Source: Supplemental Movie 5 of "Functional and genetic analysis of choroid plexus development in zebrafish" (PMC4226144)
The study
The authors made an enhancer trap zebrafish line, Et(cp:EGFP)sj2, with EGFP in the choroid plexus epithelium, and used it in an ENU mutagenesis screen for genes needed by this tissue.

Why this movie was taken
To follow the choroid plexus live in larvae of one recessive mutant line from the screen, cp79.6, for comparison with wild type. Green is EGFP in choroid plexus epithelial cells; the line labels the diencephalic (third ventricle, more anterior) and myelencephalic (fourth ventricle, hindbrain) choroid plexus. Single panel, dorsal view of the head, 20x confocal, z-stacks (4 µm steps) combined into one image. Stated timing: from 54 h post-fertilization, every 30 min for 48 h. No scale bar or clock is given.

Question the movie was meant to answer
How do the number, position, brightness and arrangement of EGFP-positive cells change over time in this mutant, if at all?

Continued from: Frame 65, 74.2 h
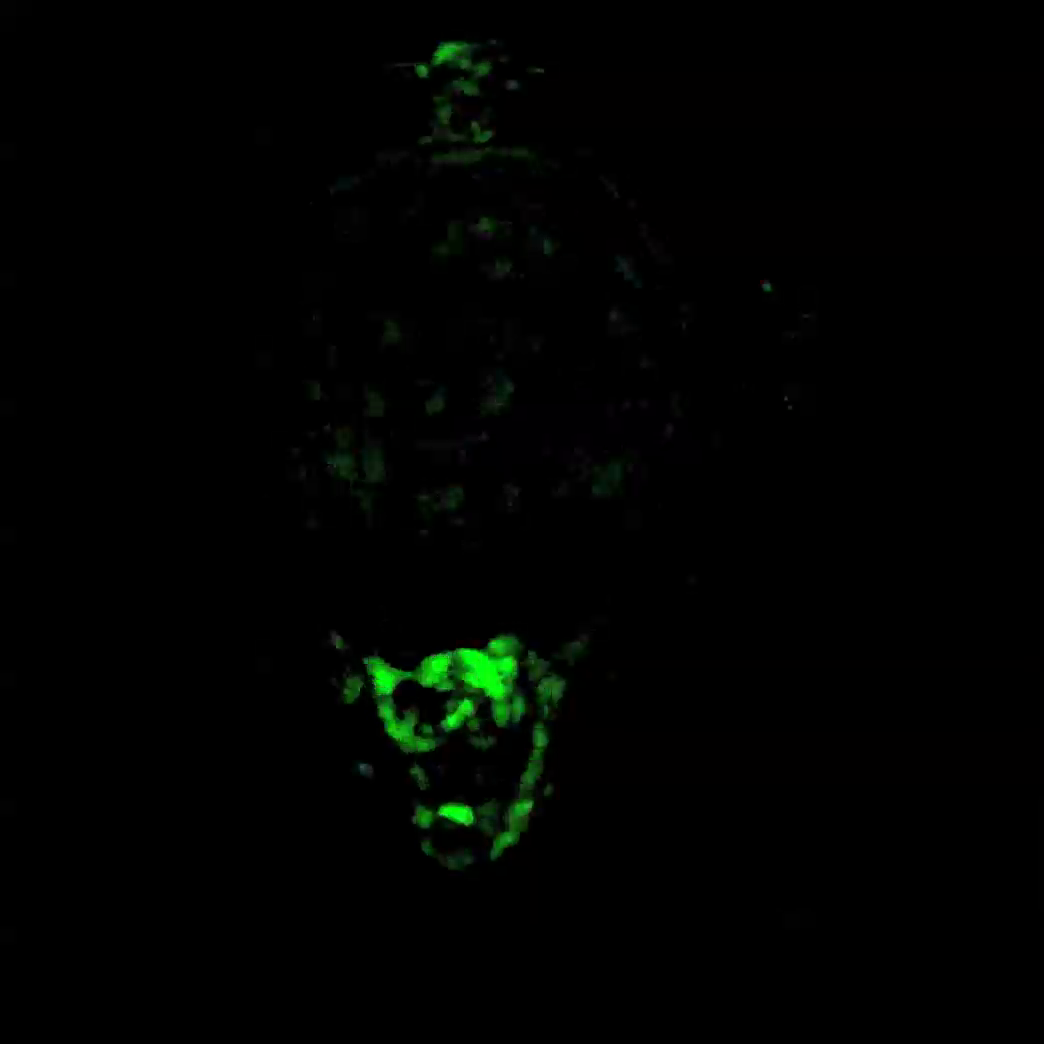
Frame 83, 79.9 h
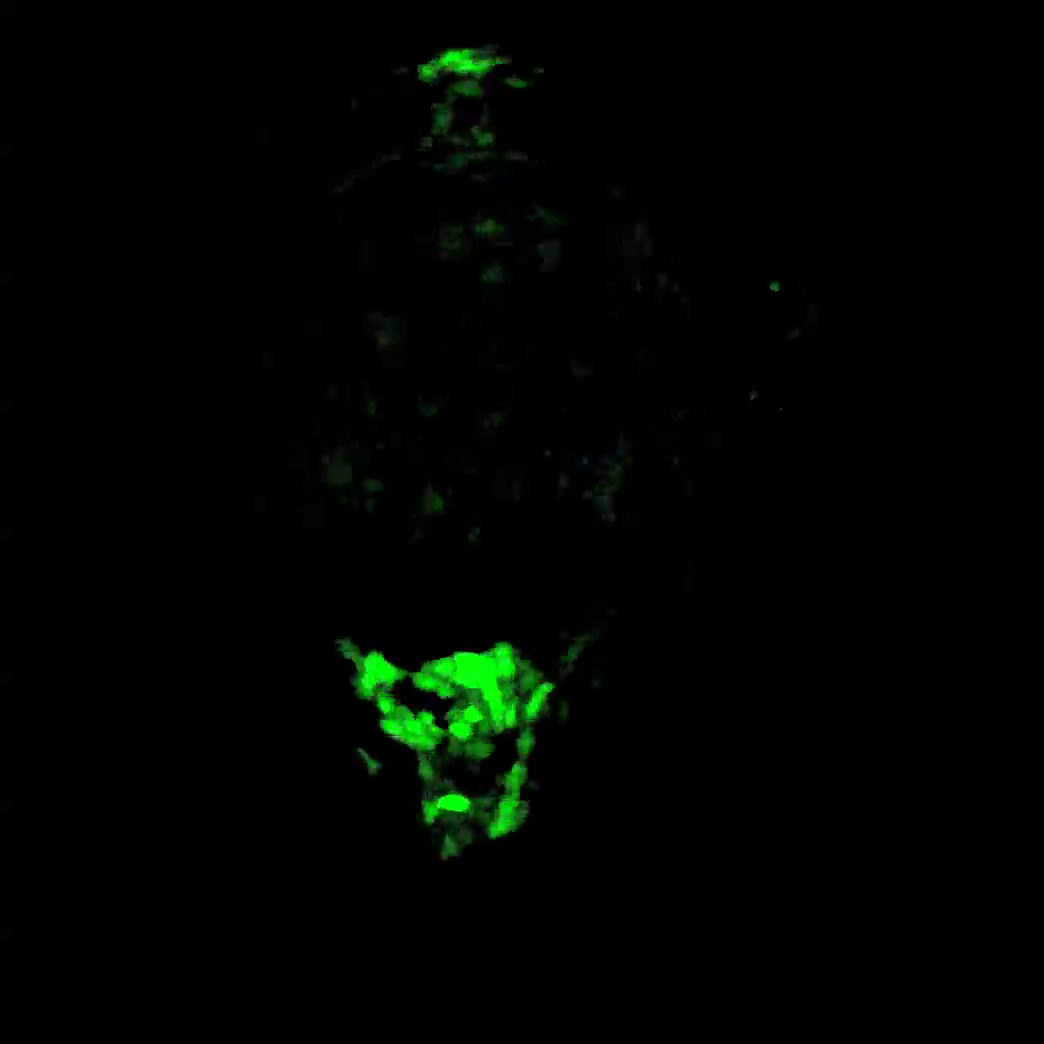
The presumed hindbrain plexus is now converging, gradually, as well as linking up. The V's limbs draw closer, narrowing the rear third by roughly a tenth, most clearly on the right. The rear tip and the rear midline cell move forward while the front margin moves slightly back. Head drift alone would shift both ends the same way, so the sheet is probably shortening and narrowing through cell rearrangement, although tilt could contribute.

The left curved band bunches up and meets the midline rod by about 77 h, narrowing the EGFP-poor gap; that contact then looks less continuous. The left limb fills in to link the band with the rear group, and the right limb's top cell becomes a bright, elongated rod beside the clump. The flank cell is an exception: it rounds up and stays bridged but does not move inward.

The probable diencephalic cluster brightens into a transverse band while midbrain cells stay dim. Gathering is therefore under way in this larva. The study's wild-type plexus is by now a compact patch with only small gaps, so this one appears later, with the caution that it is one larva of each.

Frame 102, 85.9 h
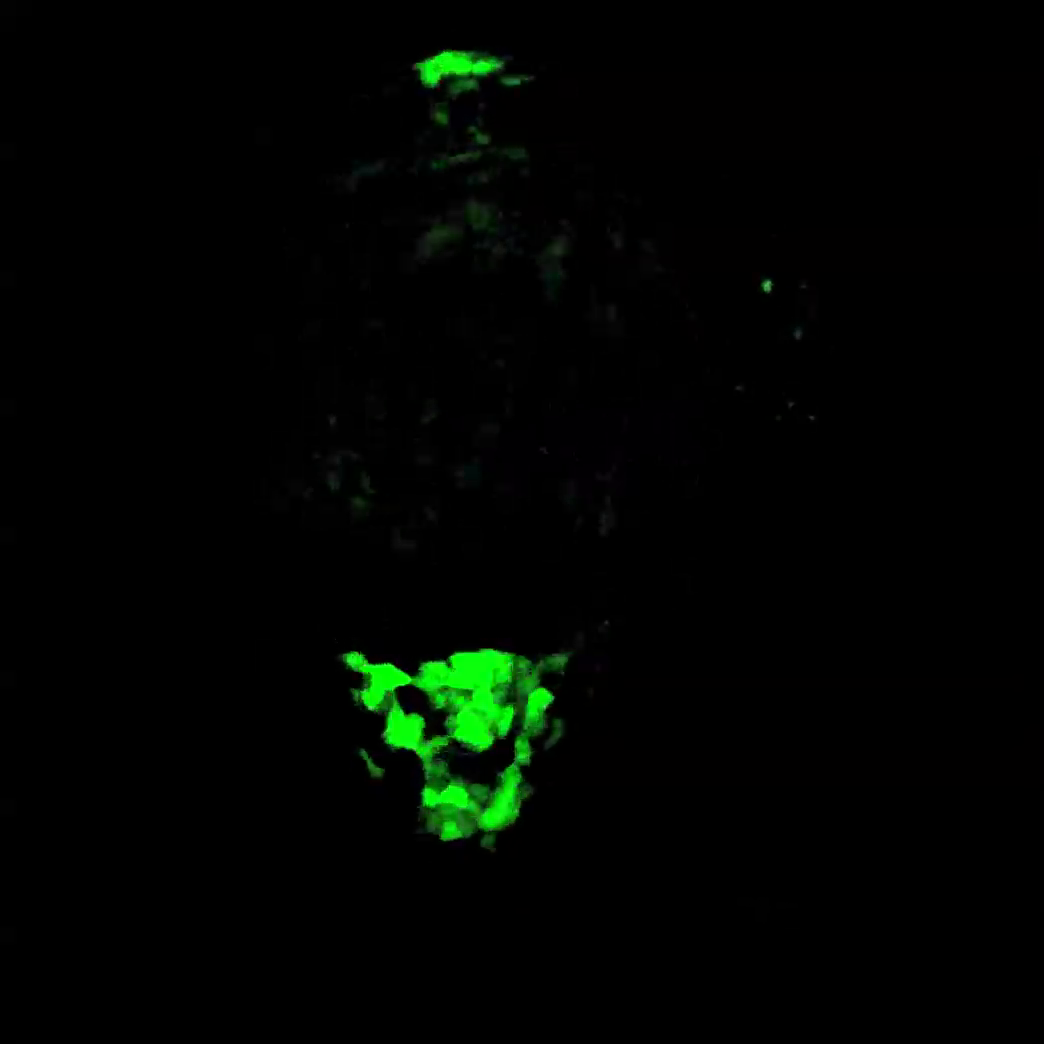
The presumed hindbrain plexus keeps converging slowly and is resolving into compact clumps. The rear tip moves forward while the front edge settles slightly back, so the sheet continues to shorten along the head axis. The left curved band draws up into a rounded mass by about 83 h, and the midline rod thickens and merges with the clump ahead of it. A dark gap now separates the two masses, so their earlier contact did not last. Cells probably pull tighter to their nearest neighbours, breaking weaker links, though tilt or depth could also open a gap.

Lateral cells begin to join in. On the right, a faint strand gives way to a cell attached to the clump's front corner, and on the left the outermost cell rounds up and edges inward with the flank cell, a small step. The isolated cell farther back stays put.

The probable diencephalic cluster becomes denser and brighter while signal just behind it fades. Reporter activity therefore persists in both plexuses, but hindbrain gathering remains incomplete.

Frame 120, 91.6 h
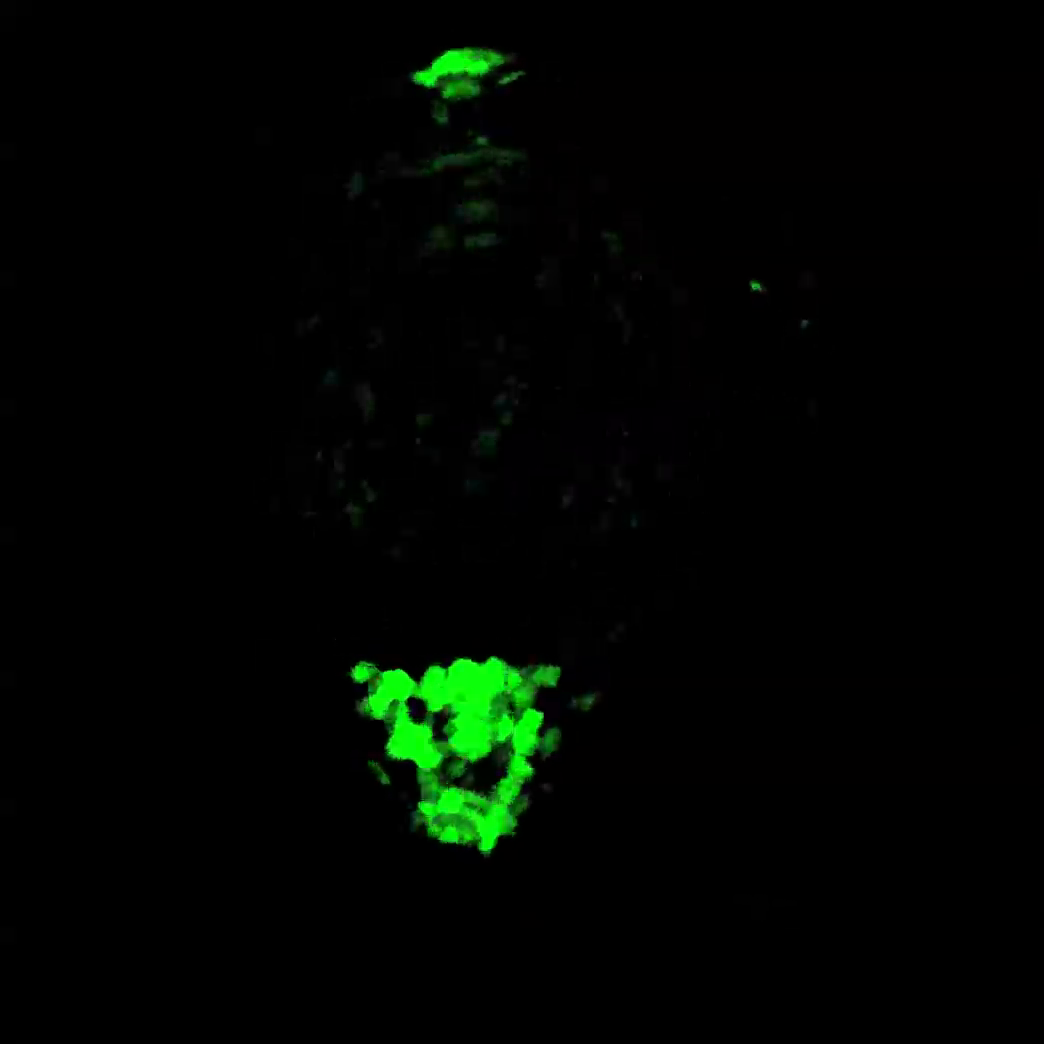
The presumed hindbrain plexus is tightening into a more continuous sheet, now more by rebuilding contacts than by shrinking. The left flank cells and the right limb's top cell each edge toward the midline, so the sheet narrows by a few per cent, which simple sideways drift would not produce. Its length barely changes: front margin and rear tip both settle back, which fits drift or tilt.

On the left, the rounded mass gains a second lobe, beginning around 87–88 h, from an area that was already dimly EGFP-positive. From about 90 h a dim bridge starts to cross the dark gap separating this mass from the midline clump, leaving a small round hole and a narrow slit, so that link is probably being rebuilt. The right limb's top cell moves closer to the clump, and the rear cells join the right limb more completely around a dimmer centre. Rounded bulges emerge along the front edge, probably individual cell bodies packing more tightly.

The probable diencephalic plexus stays compact and bright. Reporter activity and adhesion therefore persist, but openings remain and gathering is incomplete near 92 h.

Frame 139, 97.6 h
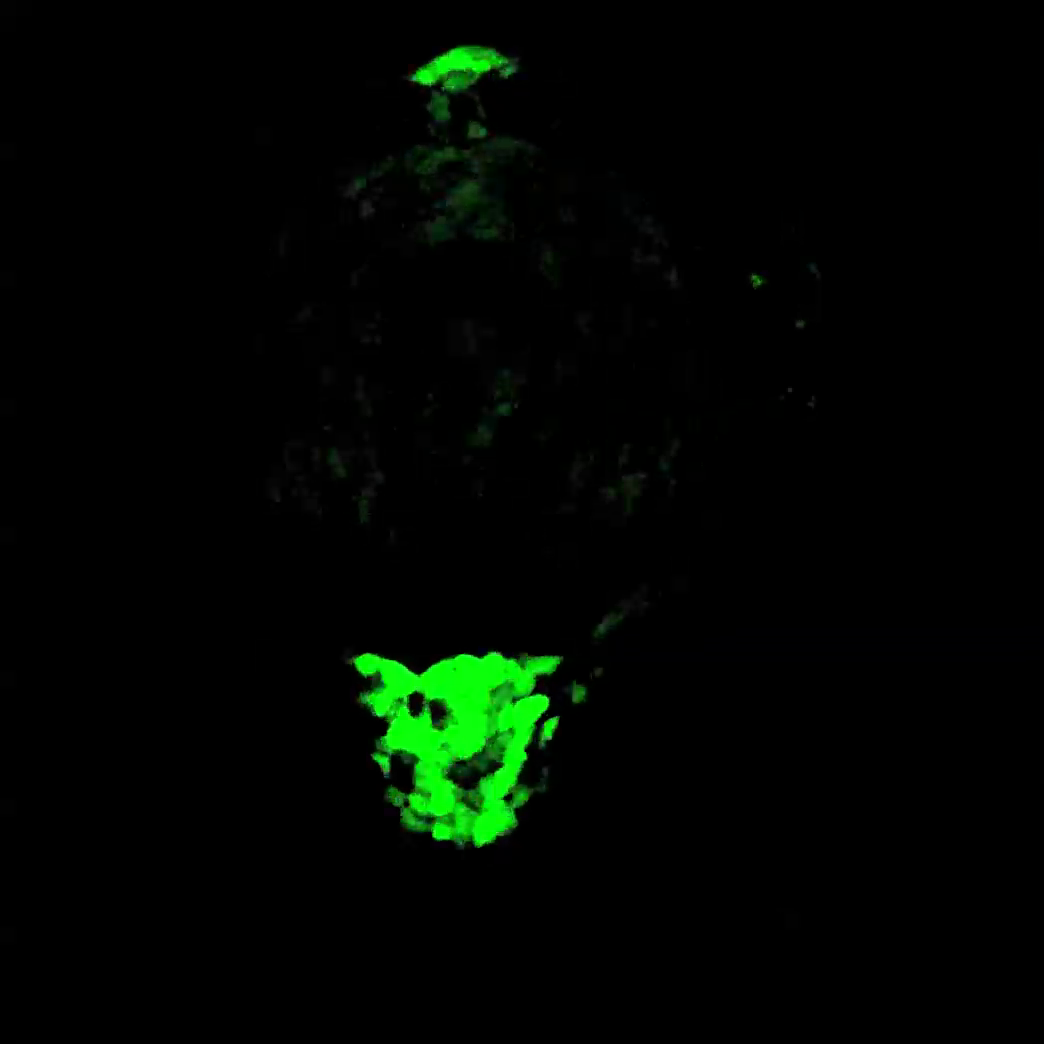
The presumed hindbrain plexus is now consolidating contacts more than converging. On the left, the rounded mass joins the midline clump mainly by about 94 h. The bridge of EGFP-positive cells across the remaining opening brightens, leaving two small holes that then persist, supporting the earlier idea that this link was being rebuilt. The flank cell and its outer neighbour become one continuous wing, and the bulging front edge smooths, probably as cells press together into an epithelial sheet. Slightly higher signal and saturation could hide boundaries, so this is not cell fusion.

The right limb straightens into a smooth rod, its front end extending forward and outward. Behind the left mass, the small lateral cell that had stayed apart appears to gain a connection to the limb, enclosing a new gap. The rear consequently becomes about a quarter broader and blunter, while front and rear edges shift slightly forward together, so the previous narrowing has not continued and the length is unchanged.

The probable diencephalic plexus stays compact and bright. Near 98 h the hindbrain sheet is more connected but still broad and perforated, with enclosed gaps equal to roughly a tenth of its area, against a few per cent at most in the study's wild-type larva at this time.

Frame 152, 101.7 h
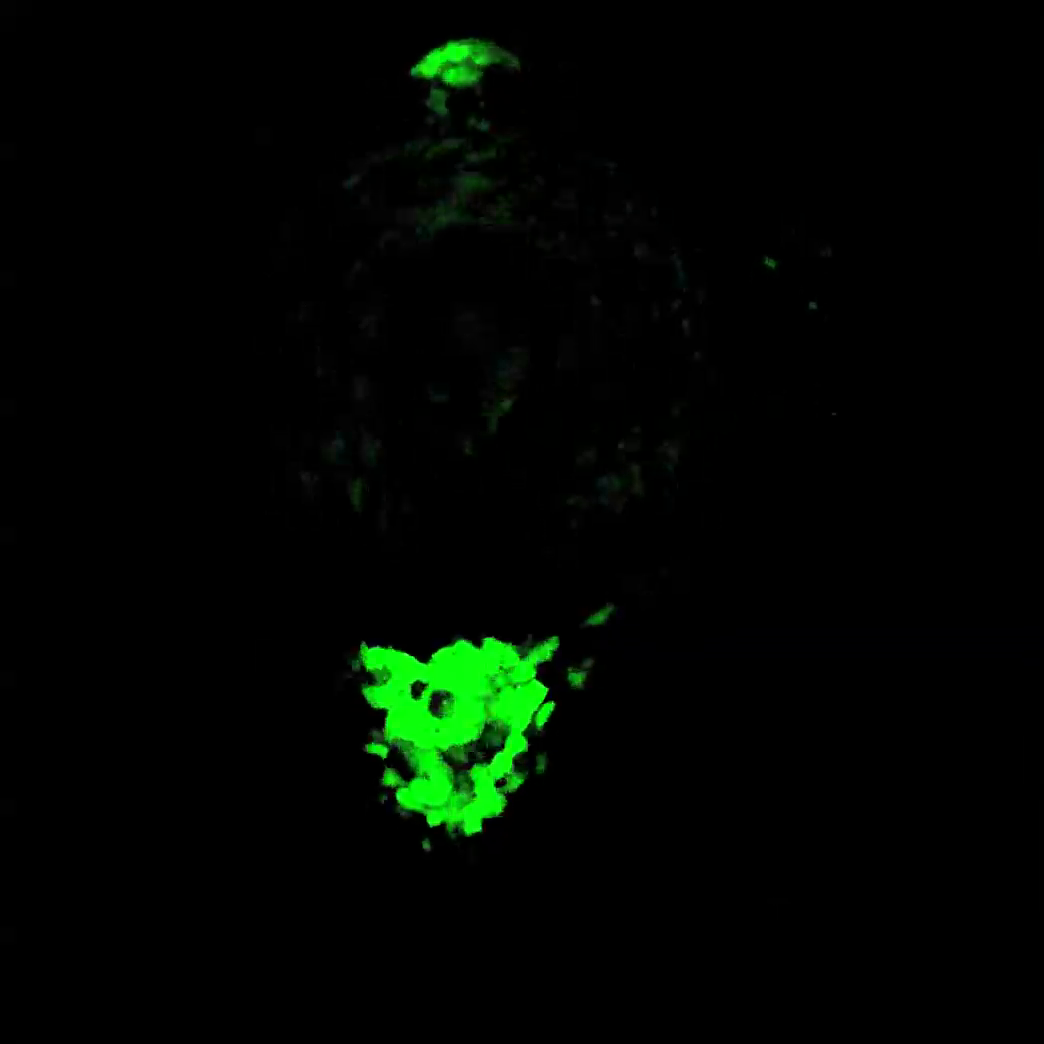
The presumed hindbrain plexus closes one seam while others loosen, so its cells are still exchanging contacts as they form a sheet. The front of the right limb, previously a separate rod, meets the midline clump and becomes broadly joined to it by 101–102 h, probably as neighbouring cells spread and adhere. Farther back, the limb becomes knobbly, and the link between the front mass and the rear cells turns narrower and dimmer.

The small left lateral cells stand apart again, so the connection suggested at 97.6 h did not hold. Two holes persist in the front mass but shrink, together losing about a third of their area, and the larger contains faint signal, perhaps from cells at another depth or a seam filling in. The sheet shows no clear narrowing or shortening: its rear is as broad as before, and both ends shift forward together.

The probable diencephalic plexus remains compact and bright. Near 102 h this larva retains both EGFP-positive populations and has partly gathered the hindbrain one, but its sheet is longer relative to the head and more open than in the study's wild-type larva.

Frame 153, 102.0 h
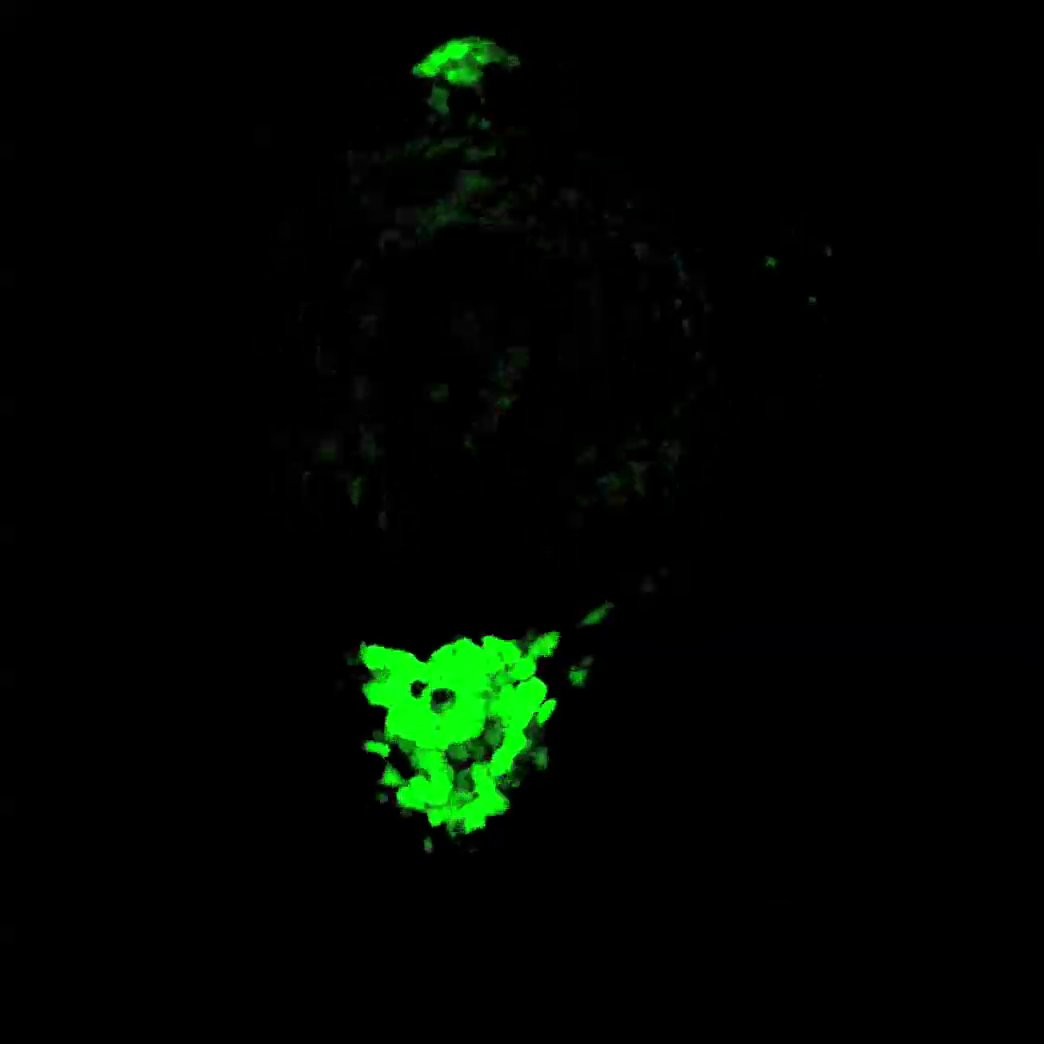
The presumed hindbrain plexus holds its overall shape over this last short step, with only small contact changes along its right side. The right limb is smoother again, so the knobbly outline noted at 101.7 h was probably a brief change in cell shape or image detail rather than the limb breaking up. Its front cell rounds off, and a narrow dark notch opens between it and the cells just ahead, while its broad join to the midline clump remains. The small cell looped against the limb's rear dims, perhaps by leaving the imaged depth.

In the gap between clump and limb, dim rounded EGFP-positive bodies are more distinct. They are probably weaker-expressing or deeper plexus cells, so the gap is not simply empty. Both holes persist, and the left lateral cells stay apart.

The probable diencephalic plexus is essentially unchanged. The movie ends with reporter activity retained in both populations and hindbrain gathering partial. The study's wild-type larva ends with a nearly gap-free plexus about two-thirds as long relative to the head, so gathering here looks delayed or incomplete; with one larva of each, and tilt unknown, the mutation is a likely but unproven cause.

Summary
The choroid plexus epithelium secretes cerebrospinal fluid into the brain ventricles and forms a barrier to blood, so its cells must become a connected sheet. At 54 h, presumed hindbrain plexus cells are dispersed around a short arc near the midline. By about 61 h, those in the arc become compact and brighter, while many other head cells fade. From about 62 to 74 h, plexus cells link largely in place into an arch, a curved band and a V-shaped pair of limbs. The flank cell joins through a bridge without moving closer. From about 75 to 87 h the sheet shortens by roughly 10–15%, its rear limbs draw together and its cells pack into rounded masses. Shortening then stops. By 102 h the masses have joined into a more continuous, still perforated sheet, whose front is about as wide as at 74 h and whose rear has broadened again. The probable diencephalic plexus first appears at about 57–61 h, ahead of a ring-like midline cluster, and becomes a compact transverse cluster by about 86–92 h.

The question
The movie answers most of it. Reporter-positive hindbrain area rises about sevenfold from 60.6 to 102 h, but saturation, over half of that area by the end, and touching cells prevent counting. I saw no clear divisions, so late reporter activation, cell spreading and unseen division all remain possible. Arrangement is clearest: dispersed cells become linked strips by 74.2 h, rounded masses by 91.6 h and a broad sheet with two holes by 102.0 h. Position changes less.

The study's wild-type larva (Movie 2) already has a mostly single, compact patch by 74 h and ends about two-thirds as long relative to the head, with gaps near 1% of its area. Here gaps still take up roughly 2–13%, depending on brightness cut-off. A second larva of the line with no named mutation (Movie 1) also becomes short and nearly gap-free by about 95 h, though it is wider. Greater length and persistent openings therefore fit delayed or incomplete gathering, while width does not separate mutant from control. Fewer separate cells are visible early here than in either control, but display settings differ. Both presumed plexuses persist. The movie holds about 96 distinct stacks, which fits the stated 30 min for 48 h; genotype rests on the file number, and each group is one larva, so the mutation is not proven as the cause.

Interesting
First, contact precedes most convergence: the flank cell bridges to the arch by about 73 h while hardly approaching. Plexus cells may build an adhesive network before tightening it. I am moderately confident of the order, but not of any traction. Membrane and cadherin reporters, with laser cutting of a bridge, would test it.

Second, one opening is divided from about 90 h into two holes, which shrink by more than half by 102 h yet stay open. Slowly closing seams now seem likelier than fixed gaps, though EGFP-negative cells or places where vessels pass remain possible. The holes are clear, but their nature is a guess. Imaging with vessel and nuclear markers and longer filming would separate these.

Third, scattered midbrain cells fade mostly from 54 to 61 h, before the steepest rise in plexus EGFP, and the ring behind the anterior plexus, probably the pineal region, fades by about 86 h. Scattered head cells also fade early in the wild-type larva, so that loss is probably not a mutant effect. The ring persists in Movie 1, so its dimming here may be tilt or depth. The enhancer trap may act transiently in other tissue, or these cells may die or move. Photoconverting single cells, with EGFP in situ hybridization and a death marker, would test it.

